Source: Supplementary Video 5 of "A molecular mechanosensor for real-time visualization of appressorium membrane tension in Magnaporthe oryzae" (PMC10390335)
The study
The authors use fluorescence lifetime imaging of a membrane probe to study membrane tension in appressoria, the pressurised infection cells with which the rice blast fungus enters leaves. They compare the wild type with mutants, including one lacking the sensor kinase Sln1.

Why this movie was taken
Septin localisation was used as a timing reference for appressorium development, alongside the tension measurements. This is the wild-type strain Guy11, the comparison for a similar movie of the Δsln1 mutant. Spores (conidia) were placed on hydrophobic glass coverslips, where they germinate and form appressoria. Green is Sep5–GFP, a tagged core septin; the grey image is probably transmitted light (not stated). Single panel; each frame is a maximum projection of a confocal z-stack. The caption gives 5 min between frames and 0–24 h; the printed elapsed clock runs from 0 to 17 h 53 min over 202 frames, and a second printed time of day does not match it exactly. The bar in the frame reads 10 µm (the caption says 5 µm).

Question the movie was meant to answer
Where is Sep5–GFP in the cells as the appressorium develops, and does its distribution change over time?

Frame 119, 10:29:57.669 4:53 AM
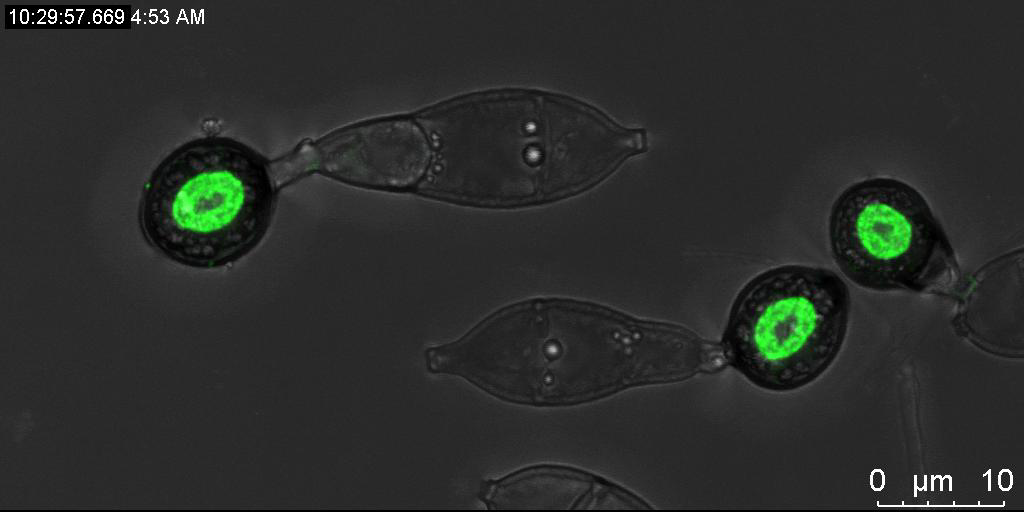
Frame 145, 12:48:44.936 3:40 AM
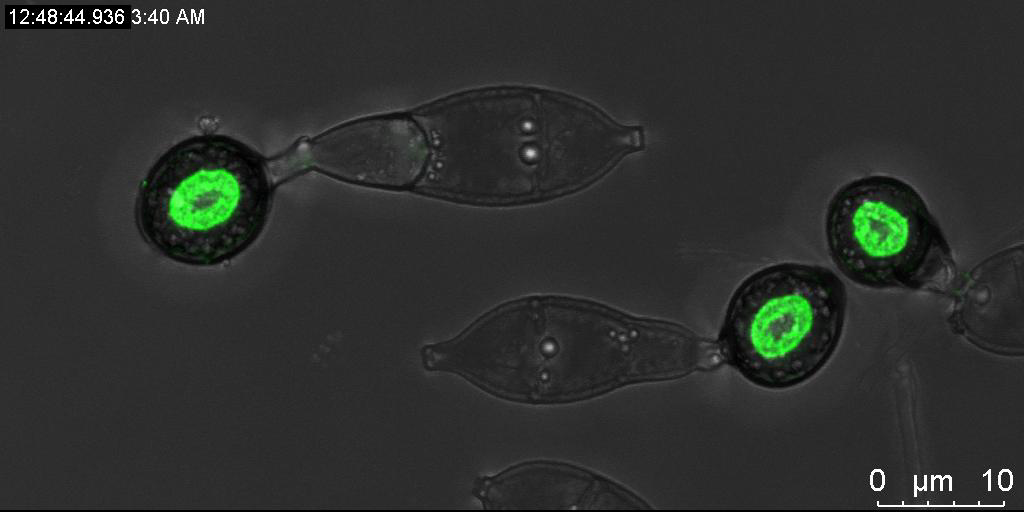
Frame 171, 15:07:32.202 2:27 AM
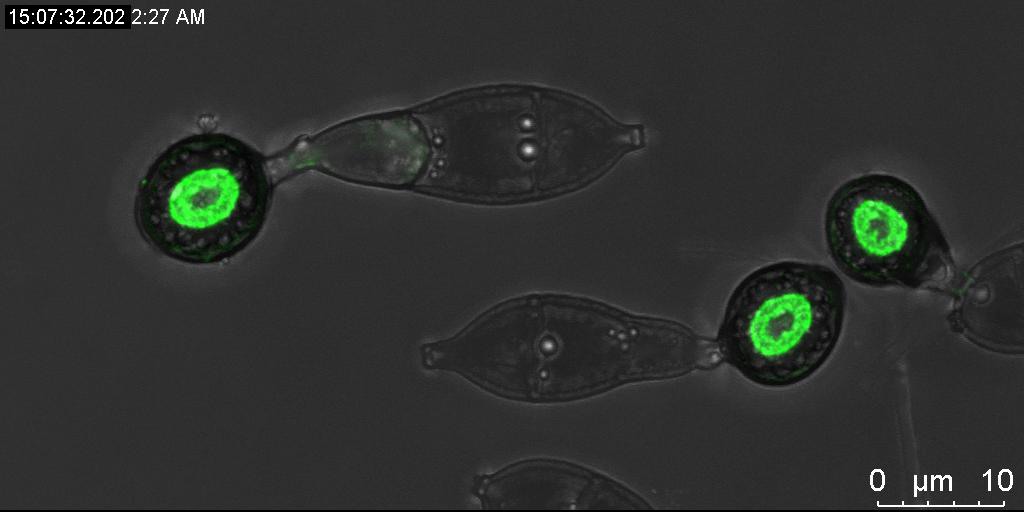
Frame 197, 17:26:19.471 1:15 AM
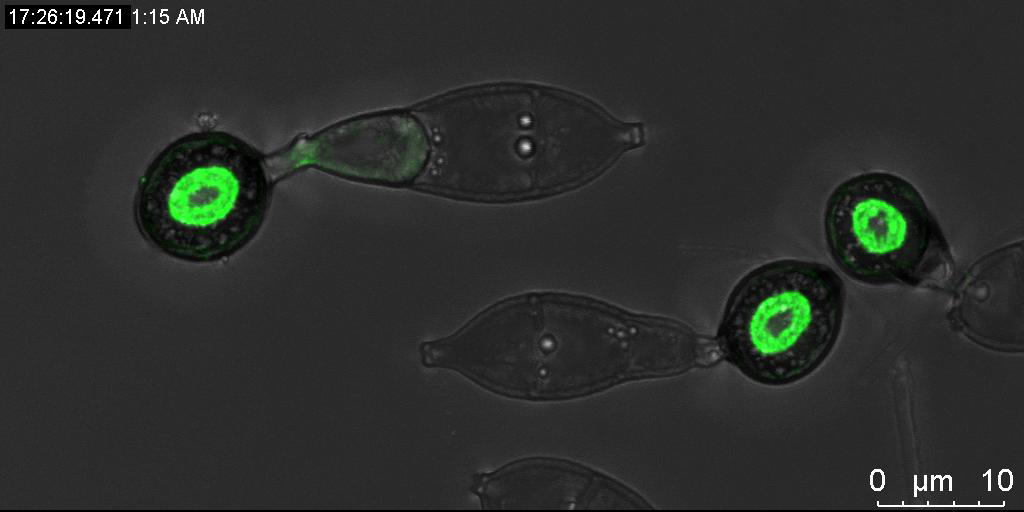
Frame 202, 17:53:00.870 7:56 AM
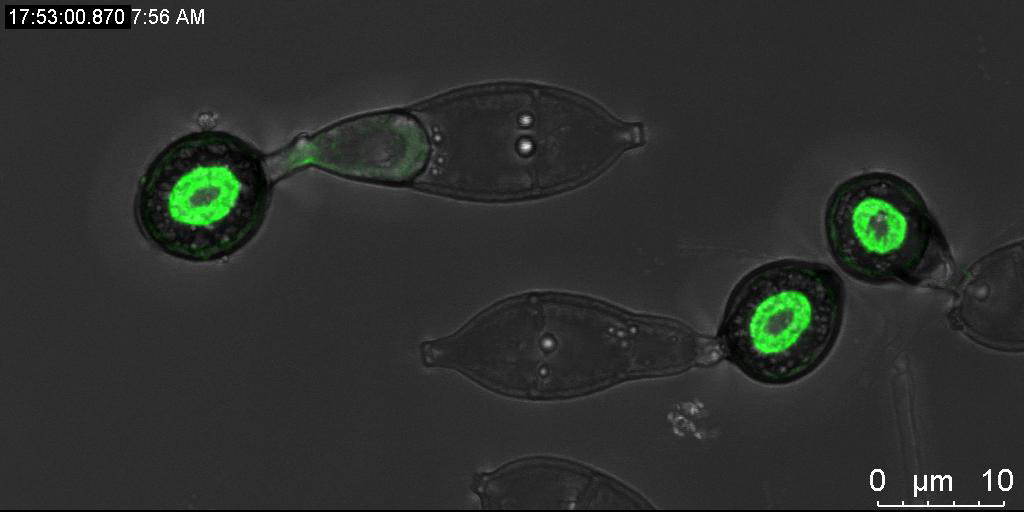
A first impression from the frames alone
One spore cell outlasts its neighbours and shows a late rise in cortical signal. Seen: after the stalk-end and middle cells empty, the germinated cell keeps a septum bulging toward them. From about 13.6 h its signal rises, strongest at the tube base, and spreads into a lining around a smooth dim interior by the end. The lower spore's corresponding cell shows no such rise. Known from other work: spore cells die in sequence from the stalk end. Inference: this cell may remain turgid and be reassembling septin, perhaps repolarising at its old exit site or responding to isolation. Its appressorium still formed a stable ring, so full spore death may not be required.

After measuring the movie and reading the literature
Two surviving spore cells slowly regain septin-channel signal
When a rice blast spore has made its infection cell its own cells usually die, but in one normal and one mutant spore the germinated cell stayed alive and, after hours of near-darkness, slowly brightened again in the septin-tag channel, mostly where its germ tube emerges; whether this is really septin is untested.

What cannot be tested comes first: there is no untagged strain and no viability, nuclear or vacuole marker here, so whether the late green is septin, and why it appears, stays open.

In rice blast the three-celled spore germinates from one cell, builds an appressorium and then dies cell by cell from the stalk end. The first reader saw one germinated cell that outlasted its neighbours and regained green signal. That is real. Its granules move to the last frame at about five times the level of emptied cells, and its septum bows 0.7-0.8 µm into the emptied neighbour. Tube-base signal falls to near zero at 8-9 h, creeps up from about 10 h and accelerates near 14 h, ending about ten times above baseline, while the dim centre stays dark. Appressorium brightness is flat or slightly falling meanwhile, and dropping over-bright frames changes nothing. 'Cortical' is not shown: the lining is a micron or more thick and follows granular cytoplasm.

The Δsln1 movie repeats it at the neck: its germinated cell survives, and tube signal dips and then returns from about 14-15 h, with almost none in the cell body. So 2 of 2 survivors show a slow sustained rise and 0 of 2 dead germinated cells do.

One measurement cuts against a simple reading. The right-hand dead cell's neck, dark for nine frames, relit abruptly at frame 97 as a curved outline and then faded. Green at this site therefore does not require a living cell. Its time course and shape differ from the survivors', but what it is, I cannot tell. A second: the wild-type appressorium rim rises in step with the survivor's neck (rho 0.83), as autofluorescence of living cells might; in Δsln1 the rim does not rise.

I still favour returning Sep5-GFP, at only 0.55: the spot sits where the tag was earlier, and neck and body behave differently. Autofluorescence is the main rival. Repolarisation is unsupported: no outgrowth by 18-22 h.

The paper does not discuss this. Fig. 6 crops the spore away; Fig. 1a at 24 h shows a survivor-like cell without comment. Survival itself is an expected minority: 84% of wild type have a single nucleus at 24 h. What remains new is the slow return of signal in two survivors. One wild-type appressorium kept its ring with a live spore cell attached, so on glass, in that one case, complete spore death was not needed for the ring; infection was not tested.

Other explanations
1) Autofluorescence rising in a starved, illuminated living cell, about 0.3. For: wild-type appressorium rims also rise (1.4 to 6.1, 0.6 to 1.8, 2.6 to 4.3) and track the neck (rho 0.83). Against: the Δsln1 rim stays at zero, though melanin could mask it; Δsln1 body barely rises. 2) Wall- or debris-bound green at the neck unrelated to cell life, as in the right-hand dead cell, about 0.1. For: same place, a check. Against: that flash was abrupt, outline-shaped and decayed; the survivor's rise is gradual, fills the neck and spreads around the cell. 3) Return of material from the appressorium, about 0.05: its total green falls only slightly and a neck septum is reported. 4) Redistribution of a fixed pool by a growing vacuole, <0.05: the whole-cell mean rises about eightfold, although clipped black exaggerates that ratio. 5) Gain, focus or drift, <0.03. 6) Signal from the survivor dying, <0.05: still moving in the last frames.

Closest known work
Nearest: PMC3308974 (opened): nuclei degenerate in order stalk-end, middle, apical, after 24 h 'always' leaving one in the appressorium; a large conidial vacuole forms and later disappears. Same order of death; it has no septin and no late signal. PMC4686016 (opened): 84% of wild-type have a single nucleus at 24 hpi, so a minority unfinished is expected. PMC12176895 (opened): the majority of wild-type conidia are dead at 24 hpi, ict1Δ and ccc2Δ mostly viable, and the cell next to the appressorium has least iron early. PMC10881174 (opened): a septum is laid in the germ-tube neck; Sep5-RFP stays at branch necks in hyphae; no surviving spore cells. PMC12089313 and PMC11808454, reviews, opened: no late conidial septin in the passages read. PMC3653863 abstract only. Shen et al. 2020 seen only as a citation. Left as new: only the slow late return of Sep5-GFP-channel signal in survivors (n=2).

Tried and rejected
My first version said neither dead cell relit; a closer look at the right-hand neck showed that wrong, and 'restricted to living cells' is withdrawn. Whole-frame registration locked onto the printed bar and was replaced by tracking the spore. 'Cortical' lining: not resolvable. Gain and bursts rejected. Repolarisation: no outgrowth. Automated septum tracing failed before about frame 100. Eight searches, titles and abstracts only, found no report of late septin return in spore cells.

